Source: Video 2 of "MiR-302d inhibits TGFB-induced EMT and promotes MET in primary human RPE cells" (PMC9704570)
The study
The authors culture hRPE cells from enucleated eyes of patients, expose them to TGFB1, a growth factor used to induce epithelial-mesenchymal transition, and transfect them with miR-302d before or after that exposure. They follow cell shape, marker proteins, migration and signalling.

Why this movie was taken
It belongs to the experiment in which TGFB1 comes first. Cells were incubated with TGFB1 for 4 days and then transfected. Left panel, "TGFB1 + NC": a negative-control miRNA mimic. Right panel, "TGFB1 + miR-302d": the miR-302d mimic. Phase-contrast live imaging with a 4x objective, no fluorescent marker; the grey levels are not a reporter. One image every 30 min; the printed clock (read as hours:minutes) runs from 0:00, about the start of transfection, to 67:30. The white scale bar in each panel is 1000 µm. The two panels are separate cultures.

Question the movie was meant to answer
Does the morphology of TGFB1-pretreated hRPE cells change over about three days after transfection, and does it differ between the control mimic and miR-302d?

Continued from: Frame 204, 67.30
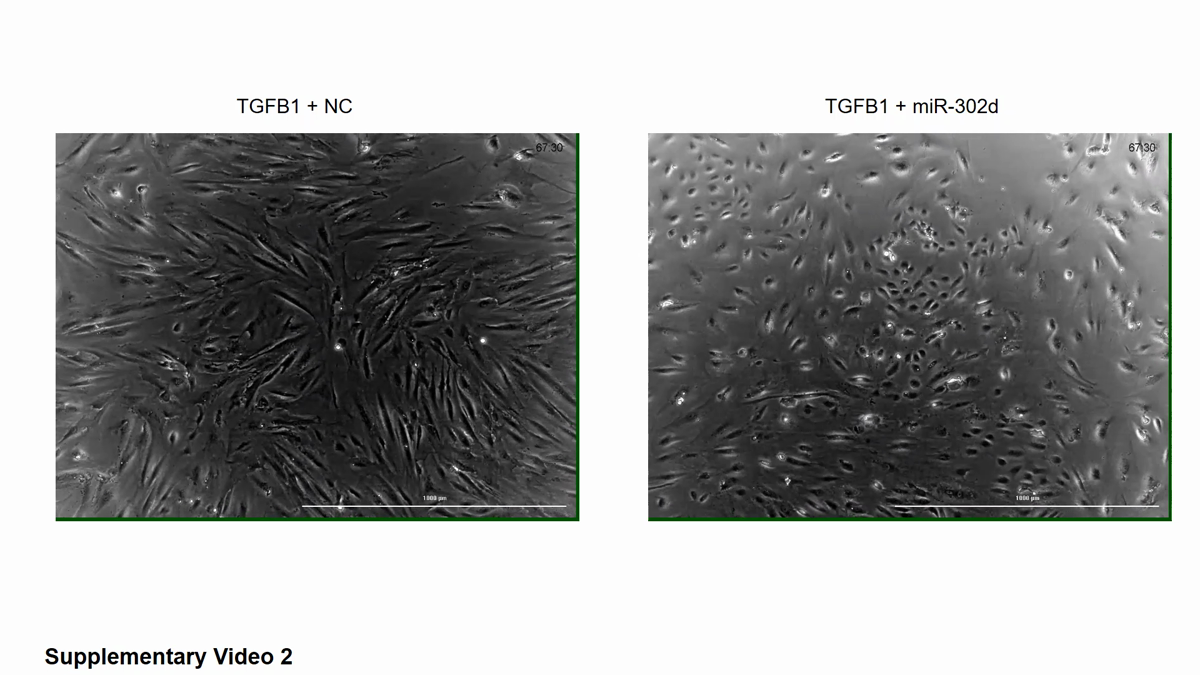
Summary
Retinal pigment epithelial cells can leave their joined, polygonal state when TGFB1 signalling through SMAD and other pathways raises contractile and matrix proteins. Both cultures begin mainly as separate spindles at 0:00, after four days of TGFB1, but the miR-302d cells are already somewhat shorter. Control cells lengthen and align by contact, forming a tight central bundle by about 4:00 and dense streams by 17:30. They peak near 4.5 times as long as wide at about 23:00, drift back to 3.4, and stay locally parallel to 67:30.

The miR-302d cells also lengthen and align at first. From about 20:00 their bodies shorten steadily, from about 3.5 times as long as wide to 2.1, and alignment falls. The shortening includes cells outside the islands, such as the lower stream. The compact islands grow from small groups present in the first hours, so only their expansion, not their origin, follows the expected mimic delay. Division helps: rounded cells beside the islands repeatedly split into small daughters, with about five doing so at 54:00–55:30. A diagonal stream re-forms locally at 58:30–60:00 but does not reverse the trend. Lower TGFBR2 and RHOC, reported miR-302 family targets [PMC12907026], could weaken contractility, and lower p21 could ease division [PMC5906557]; none was measured here.

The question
Partly answered. Morphology changes and differs between cultures: by 67:30 nearly half of the miR-302d cell bodies are less than twice as long as wide, against about a sixth of control bodies; the starting values were a quarter and a sixth. The companion movie, with the mimic given before TGFB1, shows the same contrast in separate cultures. This supports a loss of mesenchymal shape after the mimic. It does not show return to an epithelium, because no continuous cobblestone sheet or junctions are resolved, and some miR-302d spindles remain. One field per condition, and unequal shape and density at 0:00, limit attribution to the mimic. Net toxicity is an unlikely sole cause, since miR-302d cell number rises rather than falls. No culture without TGFB1 shows what full recovery would look like.

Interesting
1. Compact cells concentrate in islands seeded within hours of transfection, and by 67:30 also occupy the far upper edge and the once-crowded lower region. Pre-existing variation among primary cells, clonal division, uneven mimic uptake or local contact could explain this. Single-cell tracking from before transfection, with a labelled mimic, would separate these.

2. Compact cells sit evenly apart. They may be broad, flat cells whose thin margins are invisible at 4x, with only the thick central body showing, or truly small, repelling cells. I am unsure which. Membrane dye, ZO-1 and cadherin staining at higher magnification would decide.

3. By the same criteria, 23 divisions were scored in the miR-302d culture against 8 in the control; the two are similar up to 26:30 and separate afterwards. These are minimum counts. Control daughters re-elongate, so division alone does not make compact cells. Reports on this miRNA in pigment epithelial cells disagree: one finds it blocks TGFB-induced transition and restores epithelial features, as reviewed in [PMC12907026], while another finds that in ARPE-19 it promotes proliferation, migration and dedifferentiation through p21 without changing apoptosis [PMC5906557]. EdU, p21 and epithelial-marker staining at matched density would test whether shape change here means recovery or a proliferative, dedifferentiated state.

